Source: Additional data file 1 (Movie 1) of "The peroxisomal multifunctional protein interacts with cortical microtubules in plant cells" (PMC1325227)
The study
MFP is an enzyme of fatty acid β-oxidation in the peroxisome matrix that had earlier been found to bind microtubules in vitro. The authors express rice MFP fused to GFP in onion epidermal cells and study where it is located, which parts bind microtubules, and how peroxisomes behave in the cell cortex.

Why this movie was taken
To follow peroxisomes and cortical microtubules together in a living cell. It shows one onion epidermal cell transiently expressing GFP-MFP after particle bombardment, in an unpeeled layer still attached to the leaf segment; no drug treatment is mentioned. Single panel, greyscale epifluorescence. The one GFP marker labels both structures: bright spots are peroxisomes, fainter filaments are cortical microtubules. Actin filaments, the known tracks for plant peroxisomes, are not labelled. Green, red and blue markers, each following one peroxisome, are mentioned in the caption but are not visible in the first and last frames. 200 frames, 0.13 s apart, about 26 s. No scale bar or printed clock.

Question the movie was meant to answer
How do peroxisomes move over time, and where are they relative to the microtubules as they move or stop?

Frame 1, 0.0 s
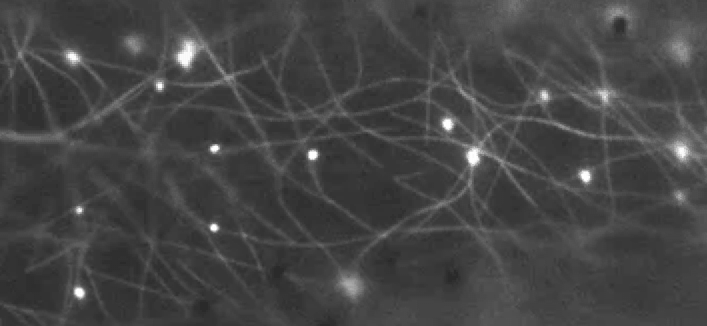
This onion epidermal cell is making a GFP-tagged β-oxidation enzyme that is found in two places. Most of the bright spots are peroxisomes that have imported GFP-MFP into their matrix, while GFP-MFP still in the cytosol probably decorates the cortical microtubules, which form a thin layer just beneath the plasma membrane. The filaments cross at many angles, and some strands are thicker and brighter, probably bundles. Overexpressed MFP could itself promote bundling, so this array may not be quite the native one.

In other plant cells, peroxisomes travel mainly on actin, driven by myosin, and microtubules are not their usual tracks. Actin is unlabelled here, so a peroxisome running along it would seem to cross empty cytoplasm. The experiment asks whether microtubules nonetheless influence where peroxisomes pause or change course.

At the start, a dozen or more peroxisomes are scattered singly through the cortex, with one pair or cluster touching. Several lie on microtubules, and a few sit where filaments converge or cross; others have no clear filament beneath them. Blurred spots are probably peroxisomes deeper in the cytoplasm. In so dense a network some overlap is expected by chance, and one frame cannot separate tethered peroxisomes from passing ones.

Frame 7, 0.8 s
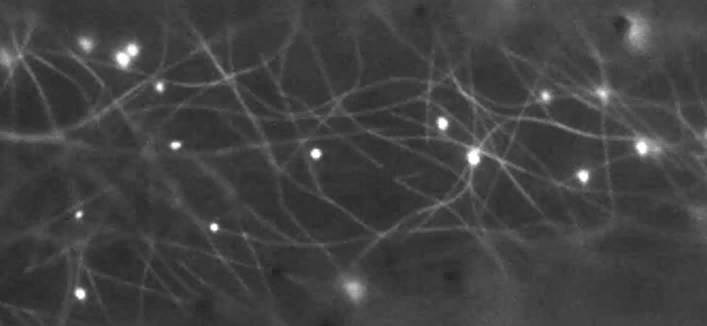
The cell is transporting some peroxisomes while holding others nearly still, and the microtubules barely shift, so this is organelle movement rather than drift of the whole cortex. A touching pair, a blurred neighbour and the peroxisome ahead of them travel the same way at similar speeds, probably along a shared actin bundle or in the cytoplasmic stream that myosin drives. The pair stays together throughout.

They pass a single peroxisome beside a microtubule bundle that hardly moves, so local flow alone does not sweep everything along; that peroxisome may be tethered. Yet the leading peroxisome runs straight through a point where microtubules converge without pausing, blurring as it leaves, perhaps because it lies deeper. Microtubule crossings are therefore not obligatory stops.

Another peroxisome sits still at first, then sets off near a faint filament. The bright one at the large convergence stays put. At the far end, two neighbours move in opposite directions, as separate tracks would allow.

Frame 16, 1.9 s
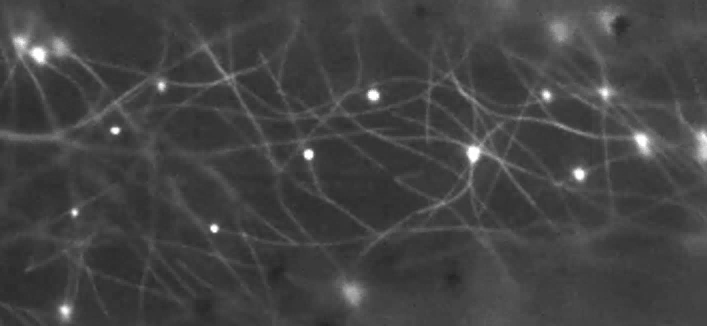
The cell keeps transport running while individual peroxisomes switch between pausing and moving. The blurred peroxisome leading the travelling group sharpens and slows sharply where the microtubules converge, while the pair behind keeps its pace and closes in. This contrasts with the earlier peroxisome that crossed the same point without stopping, so a crossing may offer only occasional contact or drag. The pair has also opened a gap, and its trailing member blurs, probably moving deeper. Those two are therefore not firmly joined, as their staying together had suggested.

Near the large convergence, a formerly slow peroxisome sets off, then bends its path to run close to an arched microtubule. An actin track lying beside that microtubule could produce the same turn. Another, near the cell's lower edge, holds still for most of the interval and then suddenly moves, as if newly engaged by myosin or released from a tether.

The bright peroxisome at the large convergence and the one beside the bundle still hold, so pausing is selective.

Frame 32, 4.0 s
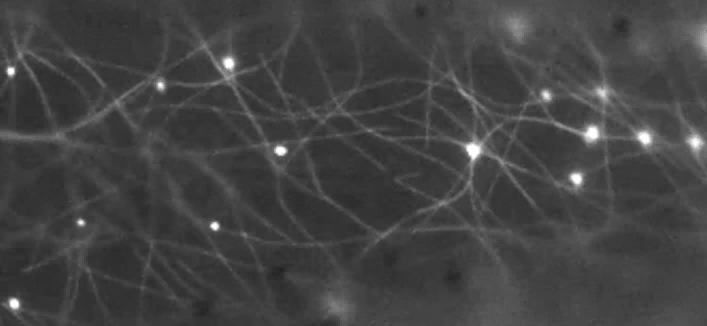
The cell lets peroxisomes pass, pause and restart within about two seconds, over a microtubule array that barely shifts. The travelling group clears the microtubule convergence and leaves view, so the leader's slowing there was brief, not a lasting capture.

A peroxisome entering from the far end meets one near the tip of a thick microtubule bundle. It slides round the underside of the resident, touching it for about half a second, and continues along the bundle while the resident keeps its place. The newcomer thus slipped past without displacing the resident, so contact alone did not free a held peroxisome. Its course matches the bundle, which either guides it or lies beside an unlabelled actin track.

The peroxisome that earlier curved along the arched microtubule now crosses several filaments at nearly constant speed, and a smaller one crosses a thick bundle without stopping. Microtubules are thus not barriers to transport. Another, initially still, creeps from one filament onto a neighbouring one, while the late starter near the lower edge runs, then slows. The peroxisome at the large convergence remains parked, consistent with tethering, though simply lacking an active motor would look the same.

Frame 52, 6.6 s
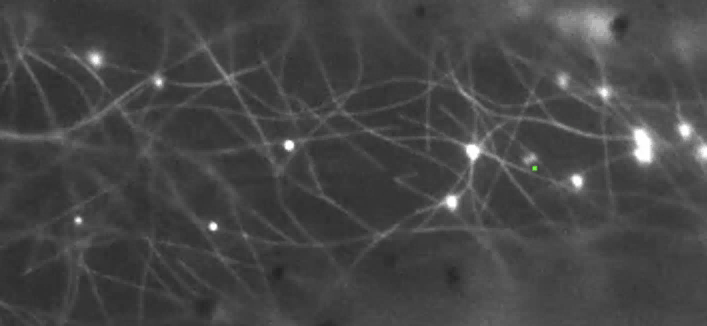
The cell is moving one peroxisome from microtubule to microtubule while others gather at a holding site. The bright one that had been running along the thick bundle leaves it and cuts diagonally across open cytoplasm and several filaments at fairly steady speed. It slows on reaching the curved bundle below the large convergence. Its departure weakens the earlier idea that the thick bundle guides it, and an unlabelled actin track run by myosin fits better. The fainter peroxisome that the authors marked emerges beside it, follows, then decelerates and nearly stops close to a filament running from the convergence.

At the thick bundle's tip the resident stays put. Two peroxisomes arriving in turn from the far end slow and dock, the first against the resident and the second against the first about half a second later, making a touching row of three. Shared tethering or a simple traffic jam could explain this.

Elsewhere, a peroxisome leaves a microtubule crossing, speeds up and passes one parked on a bundle without dislodging it. Another, long still, abruptly starts and blurs at the end. The peroxisome at the large convergence remains held.

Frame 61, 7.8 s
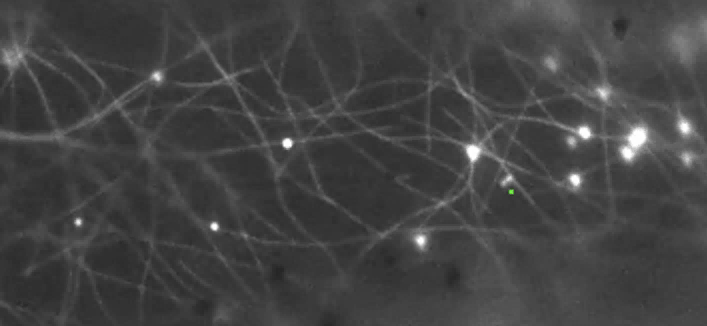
The cell turns over the holding site at the thick bundle's tip: one peroxisome breaks from the cluster and runs along the bundle, slowing as it goes. A smaller one riding with it separates at the end and heads off the bundle. The departing one was probably a recent newcomer, so its docking was brief. This is a second peroxisome taking the bundle's course and a second small one leaving it at about the same place, which suggests a recurrent route, either the bundle itself or an actin track beside it. Another arrival from the far end slows on touching the cluster but does not settle, and slides on beneath it.

The authors' marked peroxisome holds for about 0.4 s, then moves toward the large convergence, lies briefly along a filament there, and turns sharply to continue below it. Switching between crossing actin tracks, or contact with the microtubule, could redirect it. The bright one ahead also ends its slowdown, leaving the curved bundle and crossing another filament.

The peroxisome that had earlier curved along the arched microtubule blurs on reaching a distant microtubule convergence, probably deeper in the cytoplasm. The long-still starter soon halts and drifts partly back. The large-convergence peroxisome stays held, so neighbouring peroxisomes are still regulated individually.

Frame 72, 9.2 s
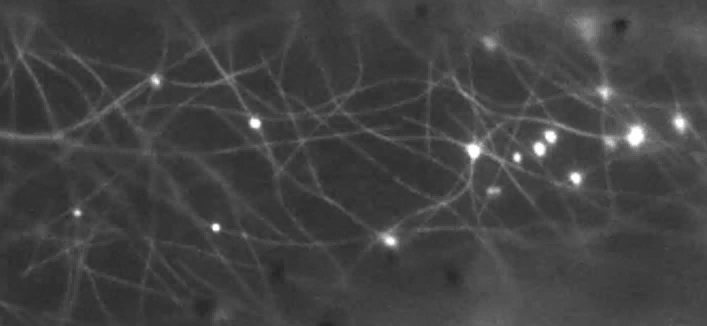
The cell's holding site at the thick bundle's tip still slows peroxisomes only briefly. The arrival that was sliding beneath the cluster clears it, runs along the bundle and catches the peroxisome that had slowed there. They touch for a few tenths of a second, then both turn off the bundle together onto a diagonal already taken by a smaller peroxisome. That shared exit suggests a branching actin route used by myosin, though contact may have helped dislodge the slower one. The smaller leader slows near the large convergence. A faint arrival from the far end overlaps the cluster, and a similarly faint spot emerges beyond it, so it probably slipped underneath without docking.

The authors' marked peroxisome stalls for nearly a second beside a filament below the large convergence, then moves on; its turn earlier led into a pause. A peroxisome parked mid-cell restarts and crosses to a neighbouring microtubule, while the bright runner bends toward a microtubule crossing. The one at the large convergence remains held despite this traffic.

Mid-array, a sharply bent microtubule loses its free arm, which shortens back to the bend, as depolymerisation from that end would do, so the array is dynamic even though its filaments hardly shift.

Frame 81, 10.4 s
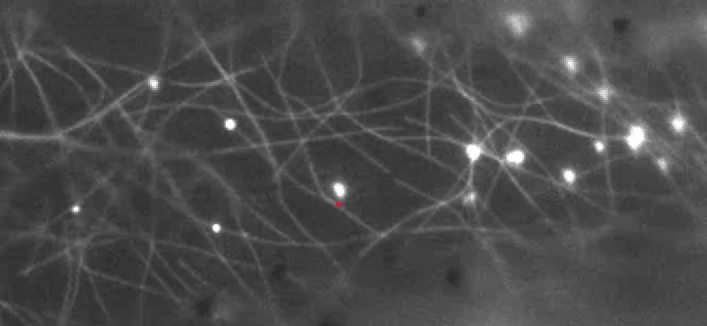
The cell splits the touching pair that had left the thick bundle together. One peroxisome reverses, crosses back over the bundle and accelerates away, blurring as it probably goes deeper. The other creeps toward the small leader and touches it beside the large convergence. Contact between peroxisomes is therefore brief, and their shared exit did not commit both to one route. A reversal suggests switching to another actin track.

The peroxisome the authors mark here leaves the microtubule crossing at the end of the curved bundle and turns to run beside a filament leading from it, at uneven speed. Another leaves its microtubule, slips back slightly and then stops where a much fainter filament passes beneath it. A dim microtubule can thus lie under a stop that seems to be in open cytoplasm, though in so dense an array that may be chance.

Below the large convergence, the faint, elongated peroxisome that the authors marked earlier, possibly two touching ones, creeps onto a filament. Two blurred peroxisomes deeper in the cytoplasm travel the same way, as in a common stream, while the one at the large convergence still holds.

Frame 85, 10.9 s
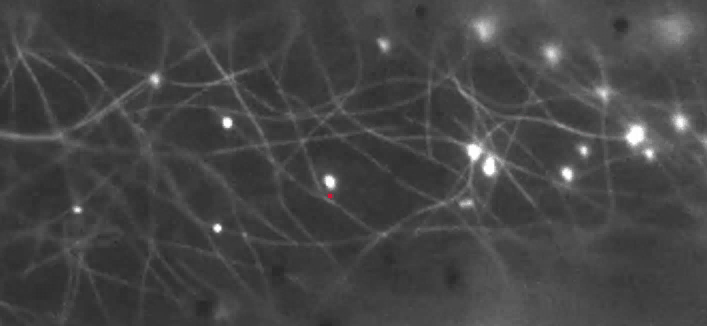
The cell carries two touching peroxisomes past a held one without dislodging it. The pair beside the large convergence advances together at nearly constant speed, then pivots as it rounds the parked peroxisome, ending with one member below the other. Both may be on the same curving actin track, or one may be pulling the other. The parked one does not follow, which favours a tether over the mere absence of flow, though it could sit on a separate path.

A small peroxisome that had been below the thick bundle moves away from it toward the large convergence. Another edges up beside the cluster at the bundle's tip, while the cluster itself holds.

The marked peroxisome advances in short, uneven steps, still close to its filament. The faint, earlier-marked one below the convergence now shows two lobes, strengthening the reading of two peroxisomes. Deeper ones keep streaming one way, and one sharpens as it probably rises toward the cortex, while another stays at a microtubule crossing.

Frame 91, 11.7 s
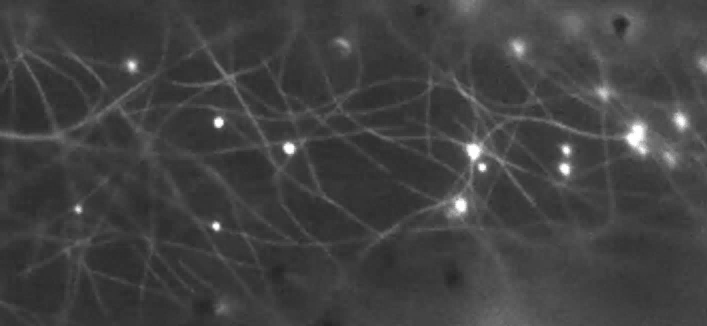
The cell separates the pair beside the large convergence. The larger member rounds the parked peroxisome and runs down close to a filament leading to the curved bundle, while the smaller shifts only slightly and stays behind. The two were thus not firmly joined, so neither was simply towing the other. The larger then reaches the faint two-lobed peroxisome, the first one the authors marked, on the curved bundle and overlaps it. An actin track beside the filament could carry it, so following a microtubule is only one reading.

The peroxisome the authors mark now switches from uneven creeping to a sustained run. It crosses its filament and ends close to another microtubule crossing, as if myosin had become fully engaged. One held on a bundle at the opposite side of the array starts abruptly after about 0.4 s and leaves it, so residence on a microtubule is reversible.

The small one from below the thick bundle slows and stops beside a near-stationary neighbour without touching it. The cluster at the bundle's tip holds as a blurred arrival nears, and the large-convergence peroxisome remains parked.

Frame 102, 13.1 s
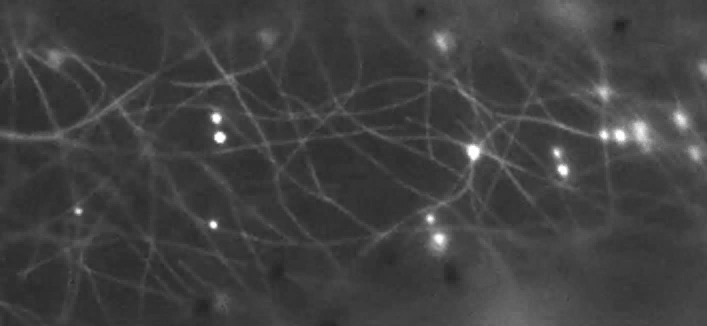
The cell now loosens the cluster at the thick bundle's tip. The cluster stretches after about 12.2 s as two peroxisomes move out along the bundle in single file. The small leader runs on to a crossing microtubule, while the larger follower, probably the long-held resident, moves only about its own width and stops. A shared actin track or the bundle itself would give this order; either way, the cluster was a temporary gathering.

The small peroxisome left beside the large convergence skirts the parked one, runs down the curved microtubule and slows, ending just off its edge. It closely follows that filament's bend, the strongest hint yet of guidance, though actin alongside would look the same. The larger one ahead leaves the curved bundle with its blurred companion, slows and stops below it.

The authors' marked peroxisome, still running, crosses filaments without pausing and closes on a near-stationary neighbour. Three peroxisomes farther up, mostly blurred, travel the same way over similar distances, suggesting common myosin-driven transport or streaming. The large-convergence peroxisome remains parked.

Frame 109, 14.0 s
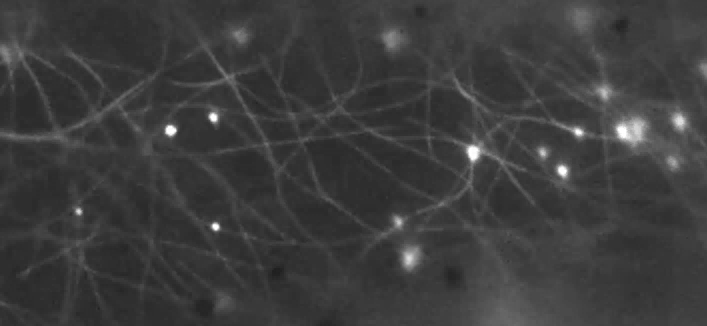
The cell lets a running peroxisome overtake a near-stationary one. The runner, the one the authors had marked, passes close by its neighbour mid-array without slowing or dislodging it, but a narrow gap stays between them, so they do not visibly touch. Two separate tracks, or a tether on the neighbour, would explain why one moves and the other does not.

On the thick bundle, the small leader creeps and then advances along the bundle. The larger peroxisome behind it stays, and the blurred members of the cluster close up against it, so neighbours on one bundle are still moved individually.

Below the curved bundle, the two peroxisomes travel together, then diverge: the smaller bends back onto the bundle's lower end while the larger slows farther from it. Both blur, probably sinking deeper. A return to the microtubule suggests contact, though an actin track crossing there would also serve.

The paused small peroxisome near the large convergence restarts and dims, leaving its neighbour behind. The deeper ones keep streaming one way, and the peroxisome at the convergence remains parked.

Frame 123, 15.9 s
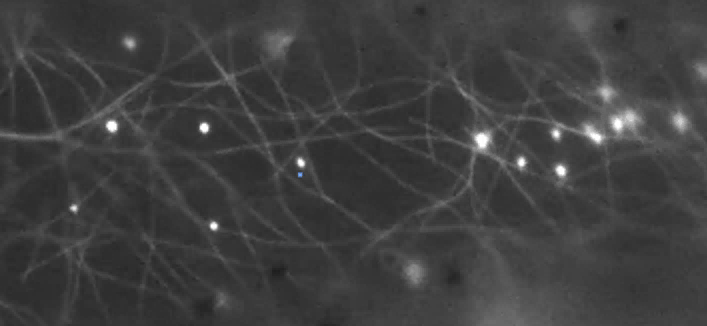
The cell finally shifts the peroxisome long parked at the large convergence: in the last 0.3 s it moves about its own width toward the thick bundle while neighbouring peroxisomes barely move. The filaments crossing there keep their places, so it leaves the crossing and does not drag it along. Its hold was therefore not permanent, though this could still be slack in a tether.

The smaller peroxisome that had returned to the curved bundle, now marked by the authors, leaves almost at once. It sharpens, probably rising toward the cortex, and crosses open cytoplasm and a microtubule at nearly constant speed. From mid-interval it runs on almost the same path that the earlier marked runner took about four seconds before. Part of that shared path lies well away from any visible filament, so both probably used one actin track. The overtaking runner, by contrast, pauses for about half a second near a filament, then resumes.

On the thick bundle, the leader creeps along and then slips off its edge, near where others turned off earlier. Behind it the cluster releases another peroxisome, and a blurred arrival passes the cluster and catches it up on the bundle. The small one near the large convergence stops by a filament radiating from it, so microtubules host pauses as well as passages.

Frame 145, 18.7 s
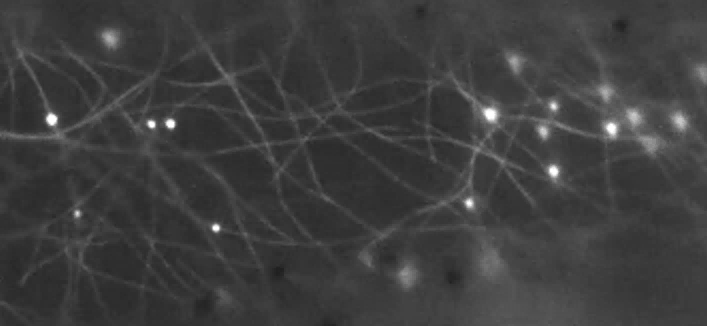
The cell shifts the peroxisome at the large convergence in two short steps separated by nearly two seconds of holding. It ends on a microtubule close to where the thick bundle begins, so it changes site without joining the traffic. A tether with slack, or one released and re-formed, would fit.

At the thick bundle, three peroxisomes separate. One crosses it and stops just beyond, one slips off its edge, and one appears to turn, cross and run away, blurring. This repeats the earlier reversal here, strengthening the case for crossing actin tracks. The cluster at the tip splits as another approaches.

The marked peroxisome slows beside a microtubule, speeds up and passes a slower neighbour, which also quickens, perhaps on the same track. Two other runs end at microtubules: the bright runner halts near a distant convergence and holds about two seconds, and the small one slows on the curved bundle. In so dense an array, some such stops could be chance.

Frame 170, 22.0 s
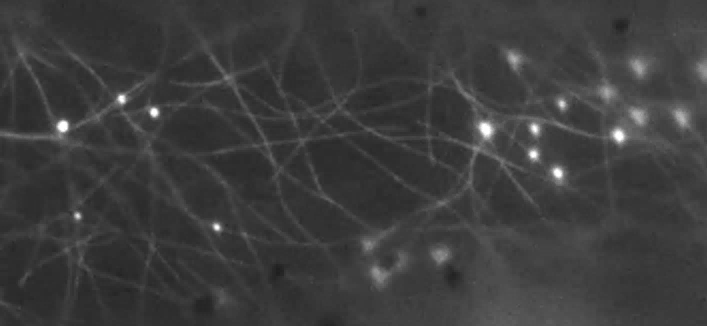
The cell draws the large-convergence peroxisome slowly and partly back toward its old site, while traffic around it continues. A slack tether could do this, but the microtubule crossing it left has not moved with it, so slow shuttling along one route is equally possible. The bright runner similarly creeps down its filament to the distant convergence, hardly leaving the microtubules.

Of the two neighbours that had passed each other, the leader, the authors' marked one, runs onto the bundle feeding that convergence, sharpens, and holds for nearly two seconds. The follower waits, advances, then stalls off the bundle. A deeper blurred peroxisome meanwhile streams over several filaments and out of view at steady speed, so only some encounters arrest movement.

A new arrival from the far end brushes past the peroxisome at the thick bundle's tip, runs just below the bundle, slows, then turns away between two slower ones. This repeated exit supports a crossing actin track. The small peroxisome on the curved bundle leaves it, accelerates and blurs, then meets a deeper one; their overlap hides which moved on.

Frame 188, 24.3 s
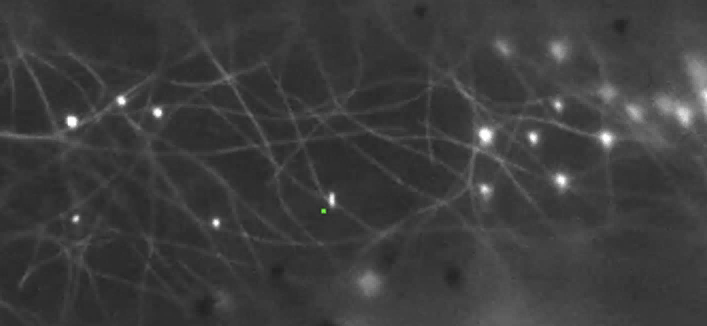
The cell carries a blurred peroxisome up to the cortex and along a microtubule. After about 0.8 s near the lower end of the curved bundle, this now-marked peroxisome runs for roughly a second, sharpening as it probably rises. It closely follows a filament leading away from the bundle, then brakes beside that filament's bend. It looks elongated and pivots once it has slowed, which suggests one contact point, though two touching peroxisomes could look similar. The microtubule may guide and catch it, but parallel actin remains possible.

The recent arrival that turned off the thick bundle completes its exit, slowing steadily until it stops next to the filament joining the large convergence to the curved bundle. The peroxisome at that convergence holds.

At the thick bundle's tip, the resident edges onto a crossing microtubule in the last 0.4 s as another arrival nears. Deeper peroxisomes keep streaming one way, while those at the distant convergence barely move.

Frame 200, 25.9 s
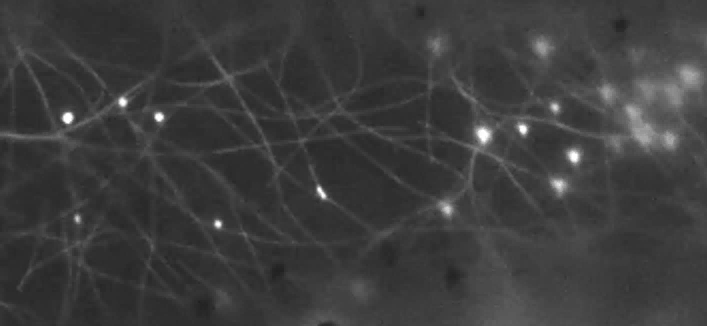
The cell ends the movie with some peroxisomes caught at microtubules and others restarting. The marked peroxisome creeps onto its filament's bend and stays there for about the last second, its elongated body swinging into and out of line with the filament. Pivoting in place fits attachment at one point better than the mere absence of a motor.

The arrival that had stopped beside the curved bundle slips onto it, pauses briefly, then follows its bend and slows again while still on it. Its earlier stop was thus a short pause. This is further evidence for guidance, though parallel actin still cannot be excluded.

The resident at the thick bundle's tip does not settle on the crossing microtubule. It leaves and accelerates through open cytoplasm below the bundle as blurred peroxisomes approach the vacated site. Above the array, a deeper one streams steadily while its neighbour lags. The large-convergence peroxisome holds. Microtubules are thus at most reversible stopping places and not obligatory tracks, and with filaments this dense many of the pauses on them could be chance overlap.

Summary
This onion epidermal cell imports GFP-MFP into its peroxisomes, while enzyme left in the cytosol probably decorates the cortical microtubules. Over 26 s the microtubule array largely keeps its layout while peroxisomes start, run, pause, turn and reverse on their own schedules, probably through intermittent engagement of myosin on unlabelled actin; in other work actin and myosin inhibitors stop plant peroxisomes (PMC1802837). Early traffic passed through a microtubule convergence with at most a brief slowdown (0.8–4.0 s). At the thick bundle's tip, three peroxisomes had gathered by 6.6 s; some then left along the bundle while others slid past (6.9–15.9 s). Touching pairs formed and separated (8.5–11.7 s), and a runner passed close by a near-stationary neighbour without touching or freeing it (13.3 s). Two peroxisomes marked by the authors took almost the same mid-array path about four seconds apart (10.5–17 s). The peroxisome at the large convergence held until about 15.6 s, moved off the crossing in two steps without dragging its filaments, then crept partly back (22.0 s). Late on, one marked peroxisome followed a filament, braked at its bend and pivoted there until the end (23–25.9 s).

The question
The movie answers this partly. It clearly shows stop-and-go movement: runs at fairly steady speed, sudden starts, pauses from tenths of a second to many seconds, turns and reversals. Runs often cross microtubules and open cytoplasm without slowing (4.0, 6.6, 15.9 s), so microtubules are neither required tracks nor barriers. Many pauses lie on or beside microtubules (0–15.6 s at the large convergence; 24.3–25.9 s at the filament bend), but others have no visible filament beneath (15–16.5 s mid-array; 22.4–23.7 s below the thick bundle). Of 27 pause sites where the filaments could be checked, 17 lie within about half a peroxisome width of one, but so do about half of randomly chosen points and half of the positions of running peroxisomes. That difference is no larger than chance could give, so this cell alone does not show preferential pausing at microtubules. In the study's oryzalin-treated cell no filaments are visible, yet peroxisomes still pause and run, so microtubules are not needed for pausing as such. Some runs followed filaments closely (13.1, 23.7, 25.9 s), but without labelled actin the movie cannot show that microtubules guide them.

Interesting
A sharply bent microtubule in mid-array loses its free arm between about 6 and 9 s, the arm shortening back to the bend. A neighbouring filament's end, which faced the bend across a gap, extends, and the two become continuous only at about 14–15 s, with a brighter stretch later where they meet. This looks like depolymerisation of one end and growth of another until they overlap. I am sure of the shortening and the closing of the gap, less sure of which ends grew; a separate microtubule marker with end labelling would test it.

Two small peroxisomes in the lower array stay near their starting sites for the whole movie, despite traffic elsewhere; one is almost fixed and the smaller one wanders over a distance larger than itself. They could be durably tethered or lack motors. I am confident they stay, not why; optical-trap pulling, with and without microtubule depolymerisation, would separate these.

Blurred peroxisomes crowd the far end by 25.9 s, more than at 0 s. This may be a local jam or a deeper stream rising into view. I am moderately sure of the gathering; fast three-dimensional imaging with labelled actin, and actin or myosin inhibition, would test it.

